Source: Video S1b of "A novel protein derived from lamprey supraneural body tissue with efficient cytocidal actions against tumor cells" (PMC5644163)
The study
The authors purify a protein from secretions of the supraneural body of adult lampreys (Lethenteron camtschaticum), name it LIP (lamprey immune protein), make a recombinant version in E. coli, and test how human tumour cell lines respond to it, using live imaging, dye and enzyme assays, western blots and mouse xenografts.

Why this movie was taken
It is one of two live recordings, of two different human cell lines, made to follow cells directly after LIP is added. This one shows K562 cells, a human chronic myeloid leukaemia line. For the live imaging the paper gives 0.5 µg/mL LIP at 37 °C and a Zeiss LSM 780 inverted microscope. The view is a single greyscale panel that looks like transmitted light, with no visible fluorescent marker. Scale bar 10 µm. No clock is printed, and the frame interval, total duration and moment of LIP addition are not stated. No untreated control is shown in this file.

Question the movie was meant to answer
Does the appearance of K562 cells change during exposure to LIP, and if so, how, when and in which cells?

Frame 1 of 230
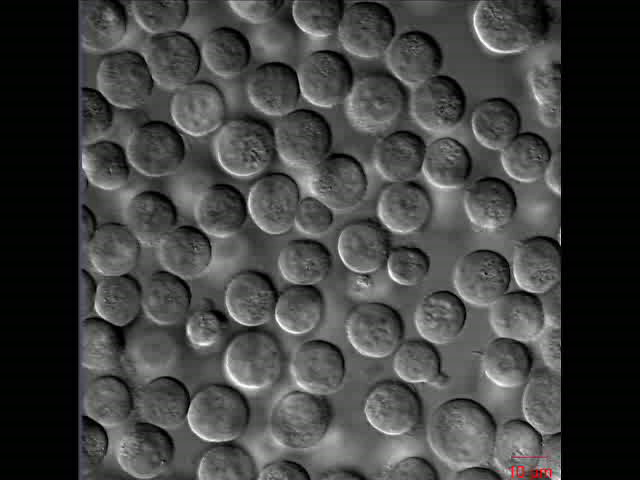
K562 cells are leukaemia cells that grow in suspension, driven by the BCR-ABL kinase. With little adhesion to spread them, the actomyosin cortex under the plasma membrane holds each cell nearly spherical. Volume depends on that membrane staying a selective barrier, with ion pumps offsetting the osmotic pull of trapped macromolecules. The experiment probes what happens when LIP meets this surface. Other work gives LIP a glycan-binding lectin module and an aerolysin-type module predicted to form a membrane pore, and reports swelling and bursting of target cells [PMC6537362]. A leaky membrane would probably show as swelling, blebbing and loss of internal texture, while apoptosis would more typically bring shrinkage and fragmentation.

For now most cells appear intact. They are smooth-edged spheres about 13 to 15 µm across, some pressed against neighbours, and many have granular cytoplasm gathered to one side, probably organelles beside a large nucleus. Their differing sizes fit an unsynchronised, dividing culture. A few already look abnormal: a compact, coarsely granular cell in the lower left with a small bud attached, a cell in the lower right that is budding off a knobby protrusion (the budded cell in what follows), and a granular fragment near the centre. These could be ordinary culture death or early LIP effects. Because the moment of addition is unknown and there is no untreated control, this frame is a reference point rather than a proven pre-treatment state.

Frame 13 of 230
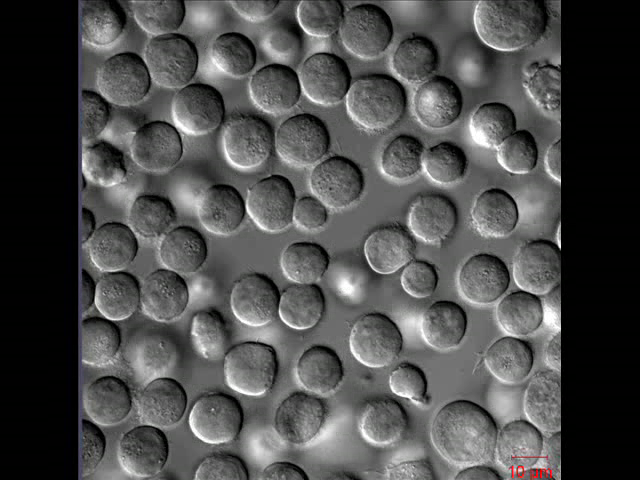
The K562 cells first keep smooth, round outlines while organelles shift inside, then nearly all of them narrow and move in one abrupt step. Their median diameter falls by about 6%, which would be roughly a sixth of their volume if it is all real, and gaps open between some neighbours. One lower-left cell turns squarish, and short hair-like projections fringe several edges. Together these fit water loss, with membrane and cortex left slack around a smaller volume. The medium was probably disturbed, perhaps by LIP addition: the MCF-7 recording from the same study also brightens and shows suddenly wrinkled cells at this same frame number, though neither file says what was done.

A new focal level probably contributes, because clustered organelles give way to fine, even granularity and blurred cells appear in new places. Either way, the direction is opposite to the swelling expected from extensive pore leakage.

A previously smooth cell at the left edge is now lumpy and pitted, so its membrane has either wrinkled as the cell lost volume or begun to bleb as the cortex loosened. Most others remain rounded, so the shape change is uneven.

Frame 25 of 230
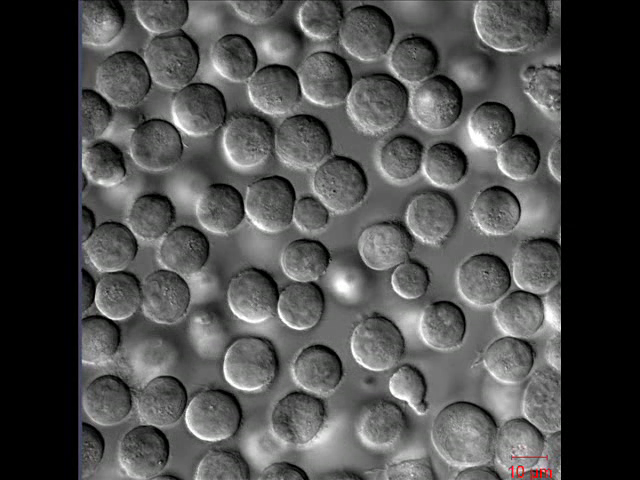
The K562 cells regain part of the width they lost: median diameter rises by about 2%, though it stays some 4 to 5% below the start. One squared-off cell becomes round as its cortex again evenly balances internal pressure. This fits ions and water re-entering after an osmotic disturbance, and a small leak through LIP pores could add to it. The file repeats each recorded image for about six frames, so this is the only new image in the interval, and the stillness around it does not show that the cells were stable. Focus also changed, because the compact cell with the small bud in the lower left drops out of view as a blur.

The lumpy cell at the left edge is now smoother and rounder, so passing wrinkles during shrinkage explain it better than lasting injury, although a different level may be in focus. The budded cell in the lower right draws out a more distinct, knobbed protrusion. That suggests a locally weak or constricted cortex, but it was abnormal from the start, so LIP cannot be singled out as the cause. No cell visibly lyses.

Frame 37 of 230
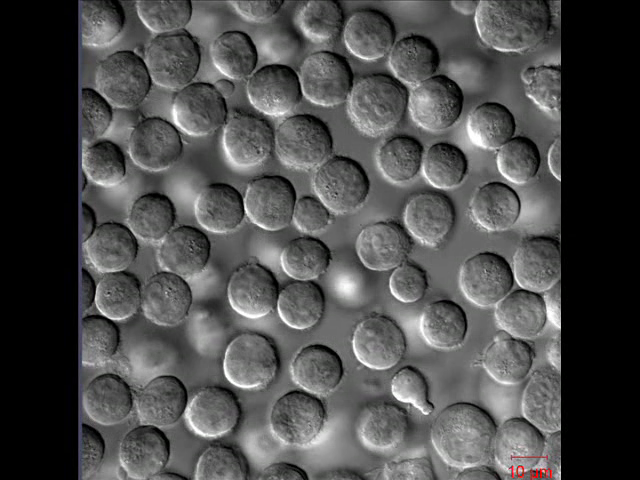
Small, smooth, rounded protrusions now appear on a few K562 cells that had nearly plain outlines. The clearest, beside an upper-left cell, starts as a slight bump early in the interval and enlarges gradually into a distinct dome. Smaller bulges appear on another upper-left cell and at the top of a cell near the right edge. They look like membrane blebs, in which the membrane lifts off its actin cortex and cytoplasm pressed outward inflates it. LIP pores admitting calcium and water could weaken that attachment, but apoptosis or ordinary culture death also causes blebbing, and small bodies can drift into focus.

The response remains local. Most cells keep their size and round outline, so there is no general swelling or lysis. Several show patchier interiors with rounded structures, possibly organelles or vacuoles, though a focal shift could expose these too. The budded cell's protrusion has lengthened into a tapered neck with a knobbed tip, extending its earlier deformation.

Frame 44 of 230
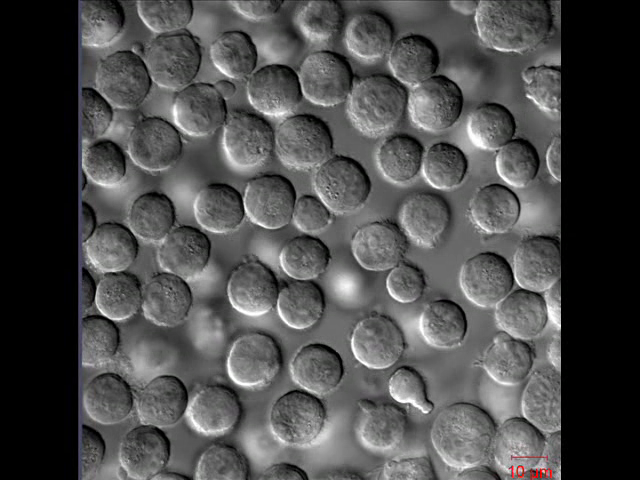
One more K562 cell is now losing its plain outline. The cell to the left of the budded cell raises a small protrusion on its upper edge, beginning as a faint bump and growing steadily into a distinct knob. Gradual growth at one fixed site fits a bleb inflating where the membrane has weakened its hold on the cortex, although this cell lies partly out of focus, so a slow tilt or rotation could also bring an existing bump into view.

The earlier dome beside the upper-left cell persists without clear further growth. Blebs driven by a healthy cortex usually retract within a minute or two, but without a time scale its persistence cannot show failed repair.

Most cells keep their size and texture, and several near the centre merely drift slightly, as expected of weakly attached cells. The change therefore remains cell by cell, with no new lysis or general swelling, and LIP remains a possible rather than demonstrated cause.

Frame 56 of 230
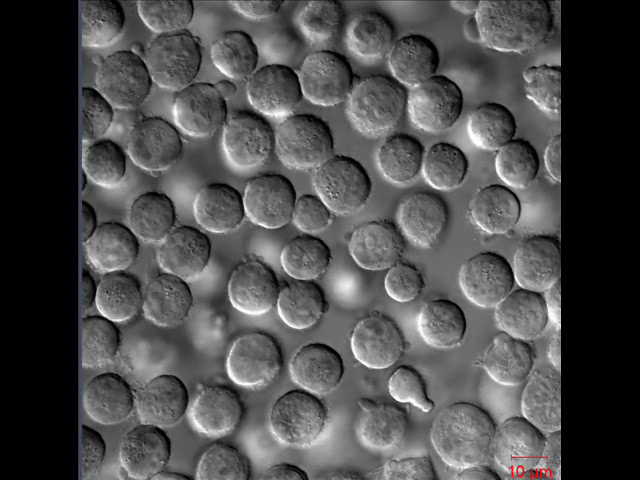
Blebbing is spreading to more K562 cells, so local loss of cortical support is no longer confined to a few. The large cell at the upper right inflates a broad, smooth dome on its left side. Smaller knobs emerge on an upper-left cell, on cells near the centre and on the right-hand cell beneath the touching pair, mostly in the later part of the interval. Because these sites face different directions while the parent cells keep their outlines, new blebs are more likely than one shared focal shift, although small debris could account for individual knobs.

Pressure probably pushes membrane outward where its attachment to actin fails. Staggered onset could reflect differences in LIP binding, calcium entry or membrane repair, none of which is measured here. The earlier upper-left dome persists, and the budded cell barely changes. Most cell bodies keep their volume and granular contents, so blebbing is proceeding without visible general swelling or lysis. It fits LIP injury, but without a control, apoptosis or culture stress remains possible.

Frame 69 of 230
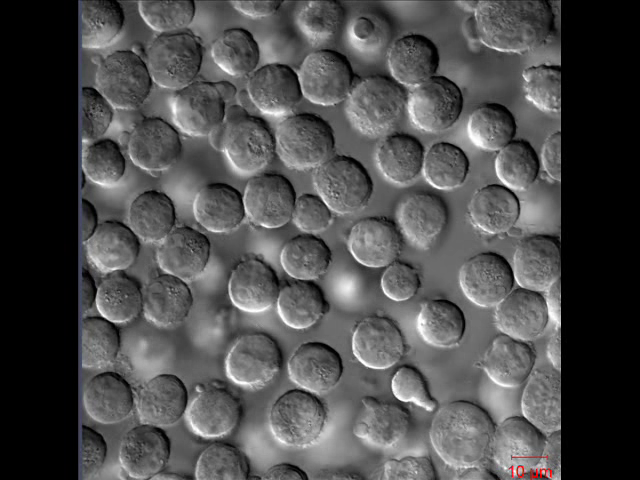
Membrane-cortex failure is deepening: existing blebs enlarge and more K562 cells bleb. The cell below the upper-left domed cell first bulges into a teardrop, then shows broad, clear lobes on its top and left side. Their smooth, granule-poor look suggests cytosolic fluid pushed the membrane outward while organelles stayed behind the cortex.

Several other changes first show in the newest image, including a round bleb on the cell left of the budded one and sharper beads on a lower-left cell. The field as a whole changes no more there than between earlier images, so these are more likely local blebbing than a shared refocus, though their speed cannot be read between widely spaced images.

One top-centre cell changes over several images: its texture fades to a pale, blurred profile around a compact sphere about 5 µm wide that grows sharper. The cell is probably moving out of the focal plane with a bleb seen face-on above or below it, although loss of cytoplasm around a condensed nucleus is also possible. Most neighbours remain similar in size and granular, so general lysis is still absent, and LIP remains a plausible but uncontrolled cause.

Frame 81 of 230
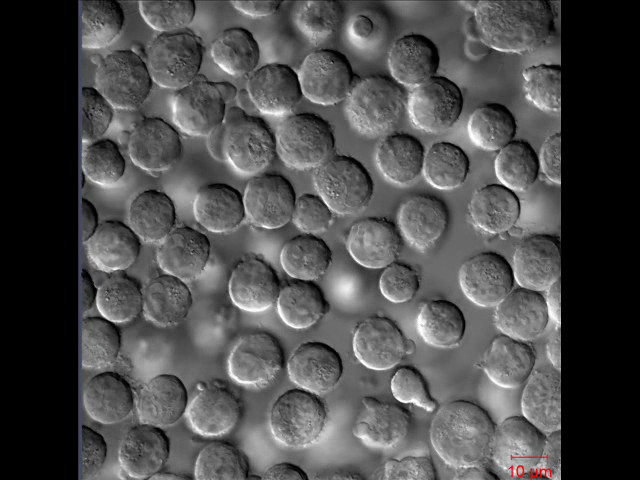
Existing blebs are expanding and few new ones start. The smooth cell above the budded one has carried a small knob, about 2 µm wide, on its right side; now that site swells into a rounded, translucent bleb 3 to 4 µm across. The detachment is therefore spreading from a place where the cortex had already failed. In the same image, the large upper-right cell shows a second, translucent round bleb clearly below its existing dome, so its cortex has let go of the membrane at more than one place. The clear left lobe on the cell below the upper-left domed cell also broadens slightly.

These blebs inflate without obvious retraction. Probably actin and myosin are not rebuilding beneath them, as LIP pores admitting calcium might cause, although apoptosis remains possible.

The pale top-centre cell keeps its compact sphere and changes little, so progression to lysis is not shown. Most other cells retain their size and granularity, with no general swelling.

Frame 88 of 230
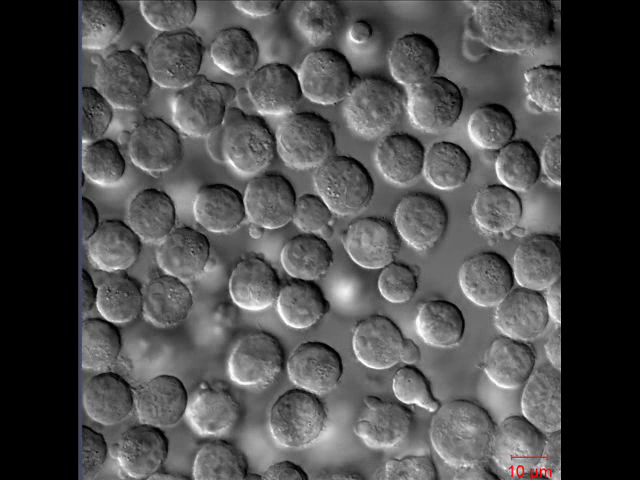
The K562 cells keep losing membrane support at individual sites, and existing blebs expand faster than any are withdrawn. The smooth cell above the budded one enlarges its right-hand bleb from about 3 to 5 µm, and the large upper-right cell's translucent lobe lengthens into a flap. New rounded bulges appear on a lower-left cell and on the knobbly cell at the right edge, and small spheres appear beside two central cells. Probably cytosol flows into membrane that the cortex cannot recapture. The right-hand bleb grows in each of three successive recorded images, which favours true inflation over a change of focus.

The pale profile around the top-centre sphere has largely faded, leaving the sphere more exposed. This could be a condensed nucleus left by a lysed cell, but a broad out-of-focus glow still surrounds it, so the cell body may simply lie above or below the plane. The lower-left beaded cell also turns paler and smoother, with the same ambiguity. Most neighbours keep their volume and granularity, so general lysis is still absent.

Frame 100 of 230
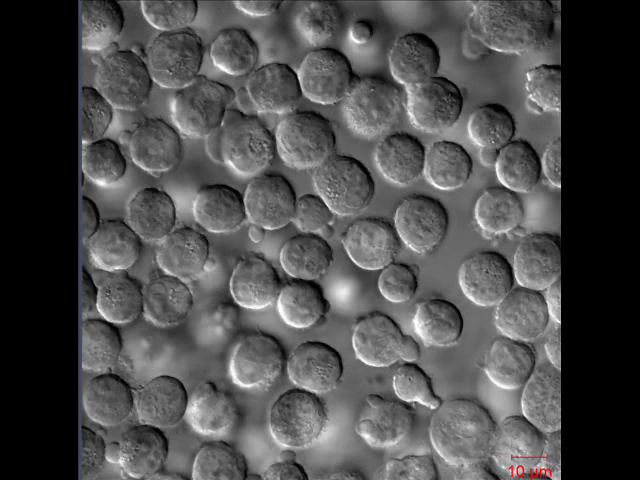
Blebs are persisting and deforming the K562 cells that carry them, while membrane lifts off the cortex at a few new sites. In the cell above the budded one, a round body with a side bleb becomes pear-shaped, its shoulder drawing out toward the bleb. The failing cortex probably now extends beyond the original detachment site, letting cytoplasm flow toward the weak region.

The lower-left cell that bulged in the previous interval shows a clearer knob on its left side. A small sphere also becomes distinct between two touching cells at the right, and another atop a cell at the bottom edge. The right-hand sphere sharpens mainly at the end, so it may be an older bleb entering focus. The large upper-right cell's flap instead becomes less distinct, which could be partial retraction or defocus.

The broad clear lobes near the upper left remain, consistent with poor cortical repair. Most cells keep their size and granular organelles, so local surface failure still does not amount to general swelling or lysis, and LIP remains an uncontrolled explanation.

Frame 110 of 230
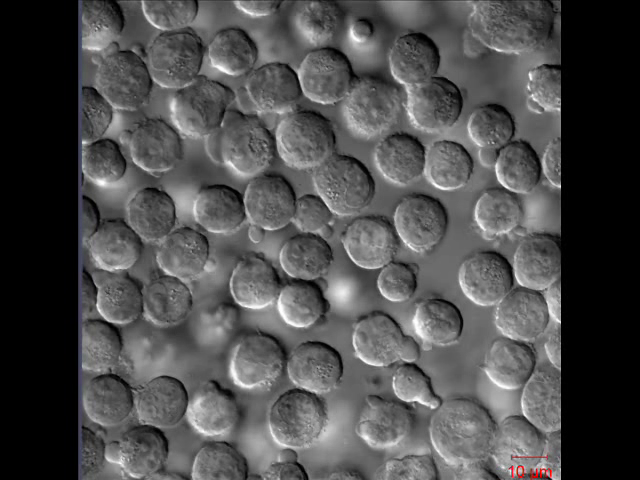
The K562 cells keep the blebs they already have and add only small ones, so surface damage is advancing slowly while the cell bodies hold together. The rounded cell to the upper right of the pear-shaped one gains a faint bump on its lower edge, and a cell in the touching central pair shows a small knob at its upper right. The bleb atop a bottom-edge cell stands out more clearly. These are probably further sites where membrane is leaving the cortex, though slight focal drift could reveal or sharpen such small features.

On the cell left of the budded one, the lobes project less and the outline looks rounder. Partial retraction would mean some cortical actomyosin still works, but rotation could also turn the lobes toward the viewer. The pear-shaped and budded cells barely change.

Most cells retain their size and granular contents. Persistent blebs without general swelling suggest that any LIP-induced leakage is limited or compensated, but apoptosis or culture stress remains possible.

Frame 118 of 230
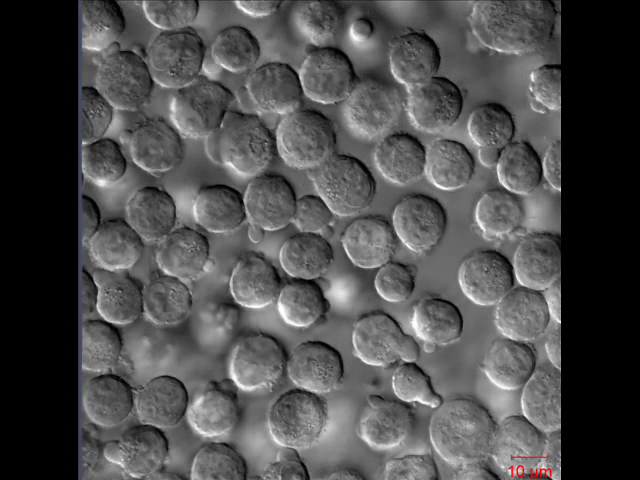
The K562 cells continue to lose membrane support at isolated sites while their bodies stay intact. The upper-left round cell shows a clearer smooth bulge on its lower-left side, a neighbour toward the centre gains a small knob at its top left, and the oval cell below bears a faint lobe at its upper-left shoulder. The bleb under the cell beside the pear-shaped one is also more distinct. These changes are spread over successive recorded images of ordinary, unhurried pace, so local blebbing explains them better than one shared shift of focus.

The cell left of the budded one keeps its upper knob and a reduced lower-left lobe much as before. The broad clear lobes near the upper left barely change either, so retraction by remaining actomyosin is not supported in these cells.

Median cell diameter has crept up by about 3% since the rebound near frame 25 but remains below its starting value. That could be slow volume recovery or a mild leak. There is no lysis, and LIP's role is still unproven.

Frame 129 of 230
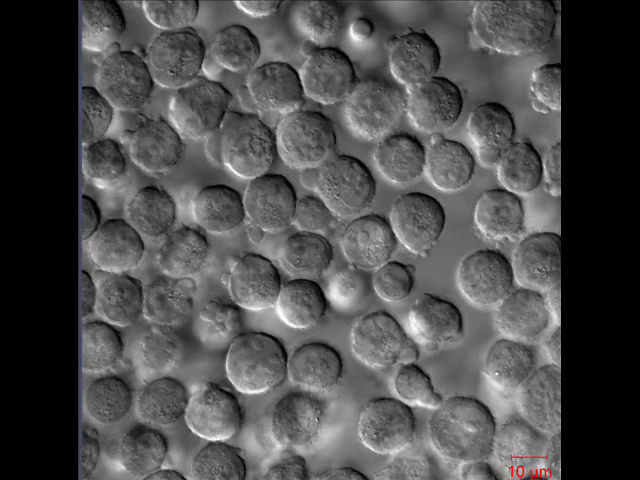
The K562 cells show no clear advance in injury; the one change, midway, alters cells right across the field. Blurred cells sharpen as others lose detail, and the change is about twice as large as between earlier images, so it is mainly a new focal level.

That level exposes damage that probably already existed. A blurred cell left of the central touching pair resolves into a rosette of rounded lobes, suggesting extensive blebbing or apoptotic fragmentation. It lies where the compact cell with a small bud was seen at the start, so this is probably the late form of a cell that was abnormal from the beginning. A central cell shows a clear crescent around denser contents, as if membrane has lifted from the cortex, and knobs appear on the elongated central cell and one of the right-hand pair.

The cell left of the budded one loses its upper knob and looks smooth and wider at the same moment, which defocus or a different slice through the cell would explain without retraction. The slightly wider profiles, about 2% in the median, also arrive with the refocus and do not establish swelling. Most cells remain granular and intact, and LIP's role is still unproven.

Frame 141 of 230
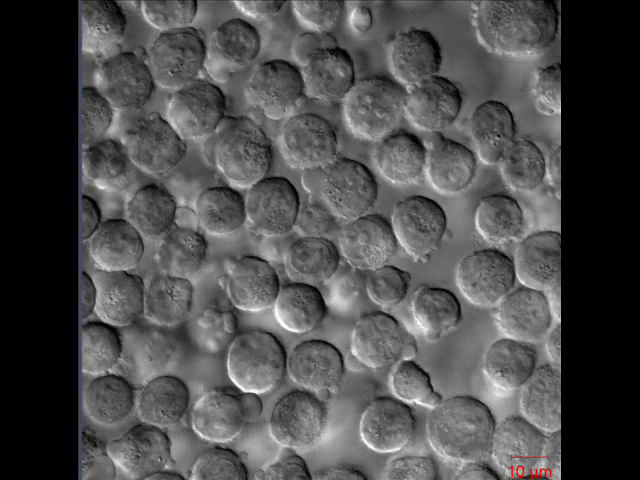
Blebbing continues by local inflation of the K562 membrane while most cell bodies stay intact. The most convincing new site is on a lower-left cell: its right side is plain at first, shows a faint bulge partway through, and ends with a smooth, nearly granule-free sphere about 6 µm across. Gradual growth at one place probably means cytosol is flowing into membrane detached from the cortex, with too little actomyosin rebuilding to pull it back. The clear lobe left of the elongated central cell also persists and is more sharply outlined.

Most other differences arrive early, when the whole field changes focus again. They include lobes near the top centre, beads along the lower edge of a central cell that now tapers, and a further clear lobe at the lower left of the cell above the budded one. Refocusing may have revealed older blebs, and could also explain the wider fringe of small projections on the large upper-right cell. The cell left of the budded one stays smooth and round.

Granular contents and cell volume are mostly retained, so general lysis is absent. LIP injury remains plausible but uncontrolled.

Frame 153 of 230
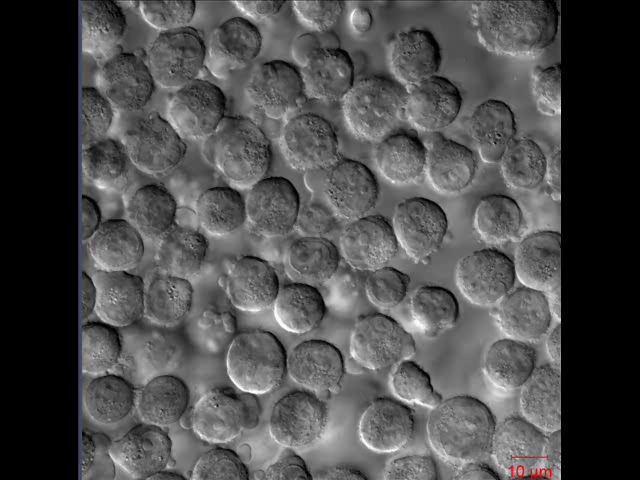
The K562 cells expand clear membrane lobes without general swelling. The lower-left cell with the smooth sphere now carries a second lobe on its opposite side, and the sphere has broadened into a cap along the cell edge. The oval cell at the upper right ends in a smooth, granule-free lobe with its granules held above a sharp boundary. That lobe lies where a small sphere sat between two touching cells many images ago, so it is an old bleb that has persisted and become more sharply separated from the body. Both cells fit cytosol filling membrane that has detached from the cortex while organelles stay behind. A knob on a bottom-edge cell also becomes distinct. The field changes little more than usual between images, so these are local changes rather than a general refocus, although their speed is unknown.

Rounded internal outlines, probably nuclei or vacuoles, are clearer in several cells, including the one with a shoulder bleb left of the oval cell. Leakage that thins the cytoplasm could expose them, but so could a small change of focus. The budded cell barely changes, most cells keep their granules and size, and lysis remains absent.

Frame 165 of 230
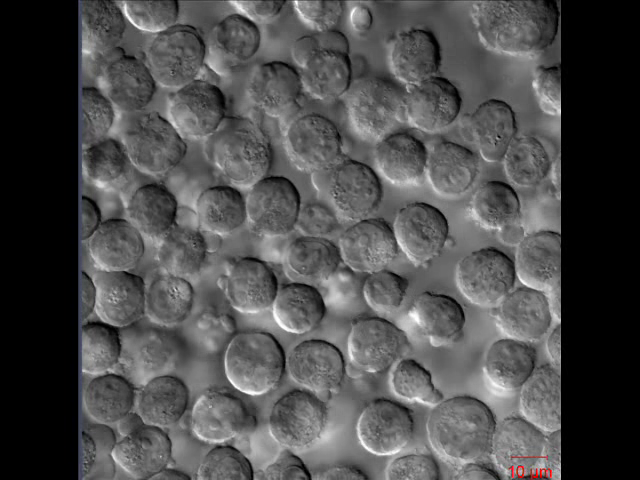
Membrane-cortex failure continues at new sites, while some K562 cells lose lobes they had earlier. The clearest case is a right-hand cell with a bumpy lower edge. It shows only a small protrusion midway, then ends with a clear, granule-free sphere about 6 to 7 µm across beside it. Cytosol has probably filled detached membrane there. Its neighbour toward the centre changes over successive images, from rounded to irregular with a knob along its lower edge, as uneven cortical tension or slow rotation would produce.

Clear lobes also appear on two lower-left cells and the pair near the top centre sharpens, but only in the last image, so onset cannot be separated from entry into focus. The large spiky cell left of the upper-right pair starts to blur while its neighbours stay sharp. It is probably moving out of the focal plane.

The lower-left cell that carried two lobes loses one and shows less of the other, and the bottom-edge knob vanishes. Retraction, detachment or defocus could explain this, so bleb persistence is less certain than I suggested. Most bodies remain granular and unswollen, without general lysis.

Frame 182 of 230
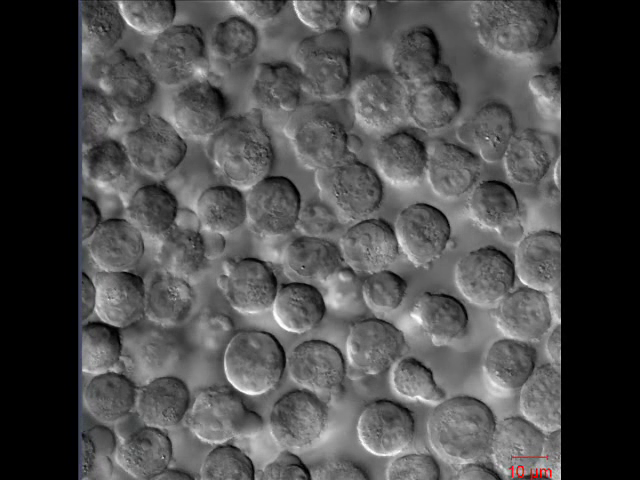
Membrane detachment continues locally. One bleb bulges from the right underside of a cell near the top right, where the edge had been plain, and becomes a clear sphere about 5 µm across. The lower-left cell that had lost lobes shows them again, with a smooth one on its right enlarging, so that cell either re-inflated the same membrane or turned its lobes back into view. Cytosol is probably filling membrane that has lost its cortical support.

The last change alters the upper cells more than the lower ones and is mainly a new focal level. It is informative about the spiky cell left of the upper-right pair, which had faded to a haze over the preceding images: its granular body and rounded internal structures return in full, so the cell is intact and had only left the focal plane. At the same level, two separate lobes at the top centre look like one broad, clear cap and a neighbour becomes knobbly. These are probably existing lobes cut at another height.

Most lower cells remain granular and unswollen, without general lysis; LIP is still an uncontrolled explanation.

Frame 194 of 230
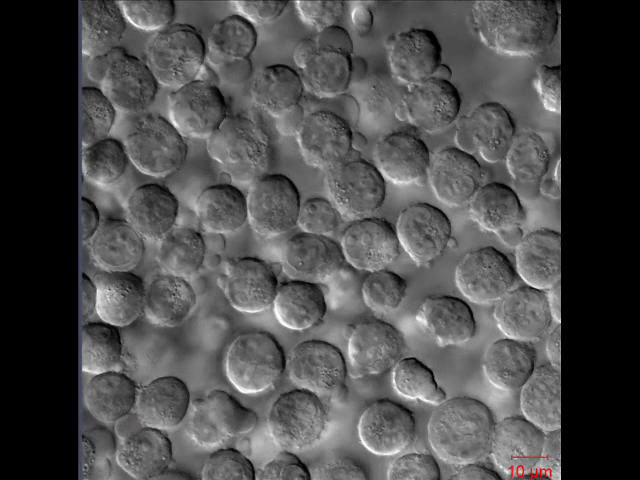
The K562 cells show membrane detached from the cortex at many sites, but most of what is newly visible arrives early, when upper cells sharpen while another blurs. The focal level has shifted again and probably exposes existing blebs. The top-centre cell shows separate clear lobes around a compact granular body.

After that, the oval upper-right cell changes more gradually: its lower clear lobe becomes more sharply notched from the granule-rich body, as expected if cytosol fills detached membrane while organelles are held back.

The spiky cell left of the upper-right pair is again a faint haze with scattered granules. It had been fading for several images, then looked fully granular for one image at the previous focal level, so it has most likely moved out of the present focal plane rather than lysed. Most other bodies stay granular and unswollen. General lysis remains absent and LIP's role uncontrolled.

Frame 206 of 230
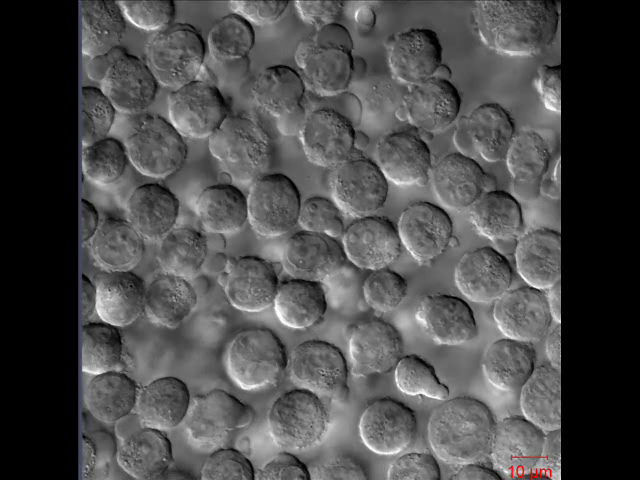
Membrane is still lifting off the cortex at new sites, and this interval is steadier than the last, so individual blebs are easier to follow. The small central K562 cell between two larger neighbours has a plain lower-right edge at first, then bulges there midway and ends with a smooth lobe about 4 µm across. Toward the right edge, an oval cell's faint, granule-free lobe becomes clearly outlined beneath its granular body. Both fit cytosol filling membrane that the cortex no longer holds, while organelles stay behind.

Other surfaces become simpler: the lower-left lobed cell loses definition in its clear lobes, and the budded cell's knobby neck smooths into a taper. Retraction is possible, but rotation or slight defocus would look the same.

The hazy cell left of the upper-right pair still shows only scattered granules. Because no image in this interval returns to the level where it was last sharp, its state cannot be judged, and defocus remains the simpler reading. Most other cells keep their volume and granules, so damage remains uneven and LIP's role uncontrolled.

